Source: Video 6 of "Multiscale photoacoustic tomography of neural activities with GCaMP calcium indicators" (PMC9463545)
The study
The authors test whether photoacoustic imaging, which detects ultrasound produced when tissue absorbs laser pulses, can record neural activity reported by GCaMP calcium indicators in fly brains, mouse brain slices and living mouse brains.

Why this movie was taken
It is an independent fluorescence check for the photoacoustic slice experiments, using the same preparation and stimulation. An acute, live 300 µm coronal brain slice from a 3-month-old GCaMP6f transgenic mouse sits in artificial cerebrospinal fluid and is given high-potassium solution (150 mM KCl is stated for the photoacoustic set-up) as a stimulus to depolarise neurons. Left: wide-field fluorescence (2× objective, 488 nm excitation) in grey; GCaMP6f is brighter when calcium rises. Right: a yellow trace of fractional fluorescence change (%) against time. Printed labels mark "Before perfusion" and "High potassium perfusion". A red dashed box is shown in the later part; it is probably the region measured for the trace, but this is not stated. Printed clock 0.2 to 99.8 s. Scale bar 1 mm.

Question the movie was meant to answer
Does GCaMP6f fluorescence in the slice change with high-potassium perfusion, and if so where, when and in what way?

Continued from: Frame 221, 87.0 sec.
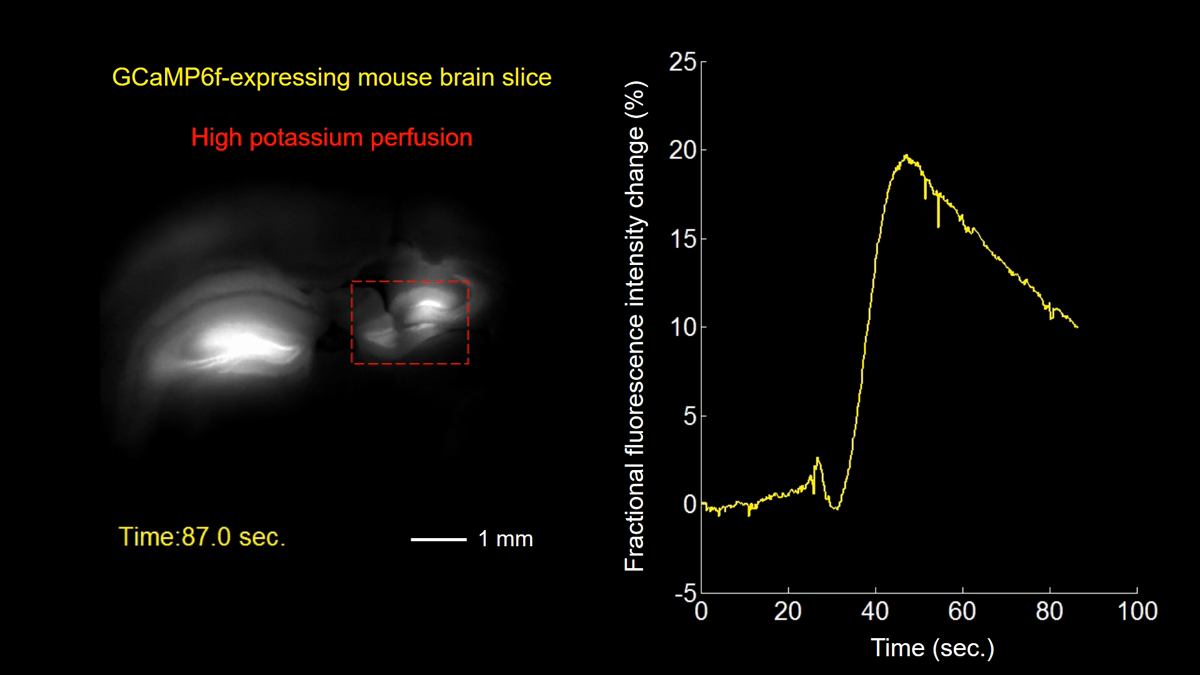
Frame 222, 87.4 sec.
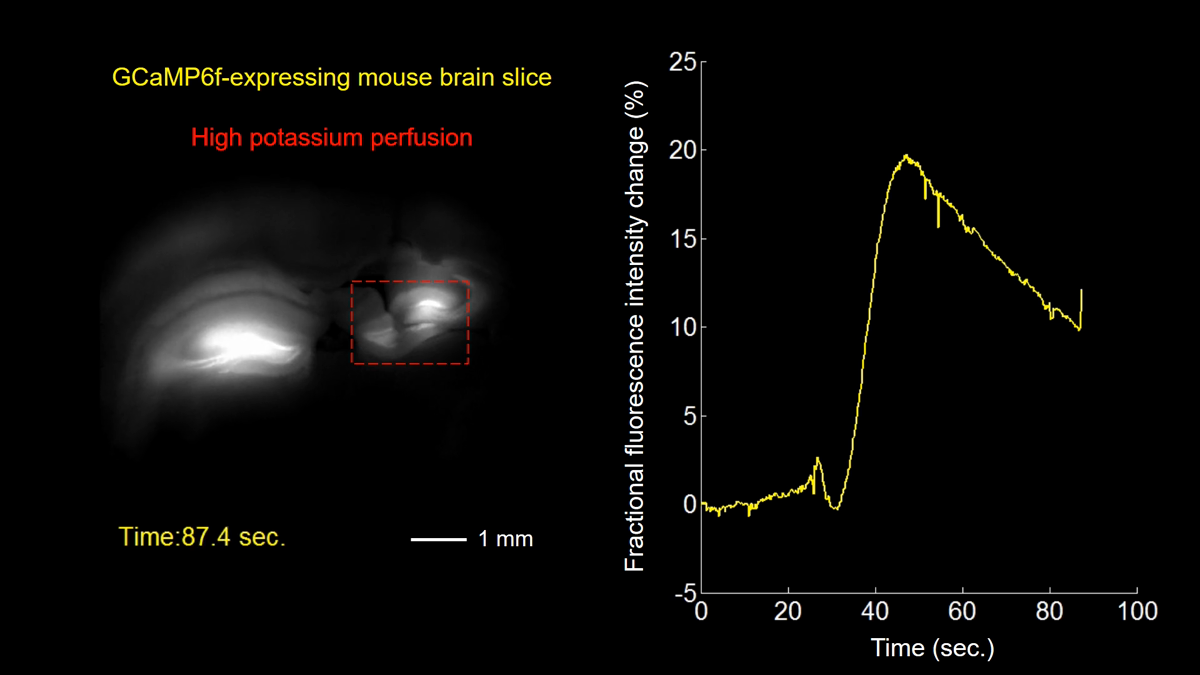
The slice's neurons probably have not taken up a new calcium load, even though the decline is abruptly interrupted. GCaMP6f fluorescence jumps from about 9.8% to 12.1% within 0.4 seconds, at least twice as fast as the steepest potassium-driven rise. GCaMP6f can follow a synchronous burst this quickly, but neurons held depolarised would have most sodium channels inactivated and could hardly fire together. A burst would require many to have partly repolarised, which this movie cannot show.

The jump also ignores which tissue had responded. The boxed hippocampus, the larger hippocampus that barely reacted to potassium, and the cortex on both sides all brighten by roughly 2 to 4% in the same instant. A shared change in illumination, detection or fluid level explains that better than simultaneous discharge in every region. It differs from the jump near 26 seconds, where the tissue itself shifted.

A decay within a second or so would leave a burst possible; a lasting offset with the same slow decline would favour a recording step.

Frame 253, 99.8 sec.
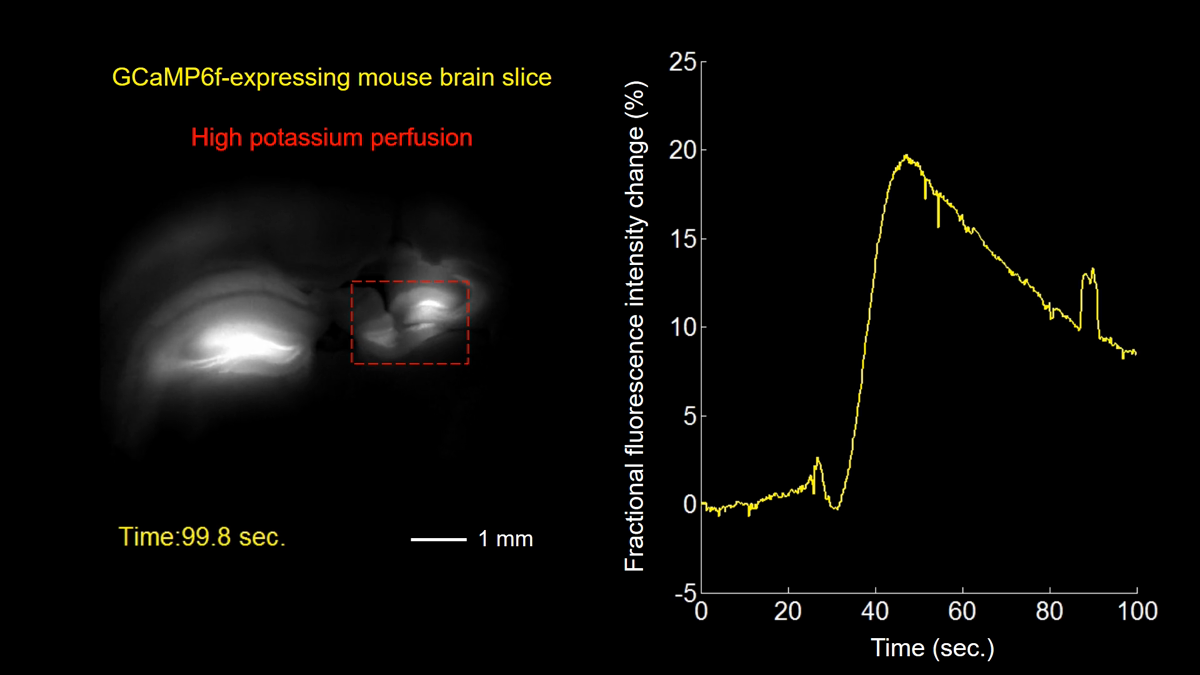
The boxed side's neurons probably resume the same slow calcium loss after a brief interruption, and keep over two-fifths of their peak signal at the end. GCaMP6f fluorescence holds near 13% for about three seconds, drops to about 9.4% by 91.6 seconds, close to where the earlier decline was heading, then eases to about 8.6%. This is neither the decaying burst nor the lasting offset I proposed. The excess disappears from responding and barely responding tissue alike, in both hemispheres, so a temporary optical or fluid disturbance is much more likely than a sustained discharge.

The final fall slows to roughly 0.1% per second. Calcium entry and removal may be nearing a new balance, as expected if some channels resist inactivation, but eight seconds is too short to show a plateau.

Overall, potassium perfusion is followed by one large, slow, transient-like rise on the boxed side. It remains strongest in the folded layers by the midline, about 17% above baseline, and about 12% in the cortex above, against about 2% in the larger hippocampus. Without washout or channel blockers, neither recovery nor the calcium's route is established.

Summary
The slice's resting neurons keep cytosolic calcium low. High potassium should depolarise them and open calcium channels, while pumps, exchangers and mitochondria remove the load; GCaMP6f reports the balance. Fluorescence stayed within about 1% of its start to 12.6 seconds, drifted to about 1.6% by 25 seconds, then jumped to 2.6% and fell back as the slice shifted slightly. The label changed to high potassium at about 28 seconds. Calcium signals then rose in sequence on the boxed side: first the cortex above, from about 28 seconds, then folded hippocampal layers beside the midline, then the bright core. The trace climbed from about 31 seconds to 19.7% near 47, then declined slowly to about 8.6% at 99.8 seconds with the label unchanged. The larger hippocampus changed by only about 2%. Waning calcium entry, as channels inactivate or bath potassium falls, probably set the decline, although acidification or swelling of the responding cells could contribute. A slice-wide step from about 87 to 91 seconds was probably an optical or fluid disturbance.

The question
Yes for this slice, with the cause inferred. When and how: after potassium perfusion begins, the trace makes one smooth rise, starting about three seconds later, peaking after about 19 seconds and losing over half its height by the end (frames from 38.6 to 99.8 seconds, against the baseline to 27.8). Where: the trace follows the boxed tissue. There the folded layers gain about 40% and the bright core nearly 20%. The cortex above gains almost 60%, though its dim baseline makes that figure uncertain. The opposite hippocampus barely responds, even where it is below display maximum. One slice, without normal-potassium perfusion or washout, makes potassium the likely cause rather than a proven one. The same study's photoacoustic slice movie also rises after perfusion and then falls, which supports the time course.

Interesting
First, the response is one-sided and ordered, crossing about 2 mm from cortex to folded layers in five to six seconds. That is roughly 25 mm per minute, faster than spreading depolarisation in mouse hippocampal slices, 1.4 to 8.6 mm per minute (PMC8663723), so bath-borne potassium is the likelier explanation. A dye in the perfusate and a reversed flow direction would test it; a healthy but unreached opposite hippocampus should then respond.

Second, the signal falls by more than half while the label is unchanged, only in tissue that responded, and fastest in the cortex. This argues against general bleaching or dimming. Channel inactivation could limit calcium entry; moderately likely, but acidification could dim GCaMP6f too. Calcium-channel blockers, bath potassium electrodes and a pH or calcium-insensitive fluorescent reference would separate these.

Third, the innermost layers of both hippocampi dim by 7 to 12% between about 26 and 31 seconds, before those on the boxed side brighten strongly. I favour a focus shift, since the slice moved at that time, but early swelling is possible. A calcium-insensitive label and mock perfusion would decide.

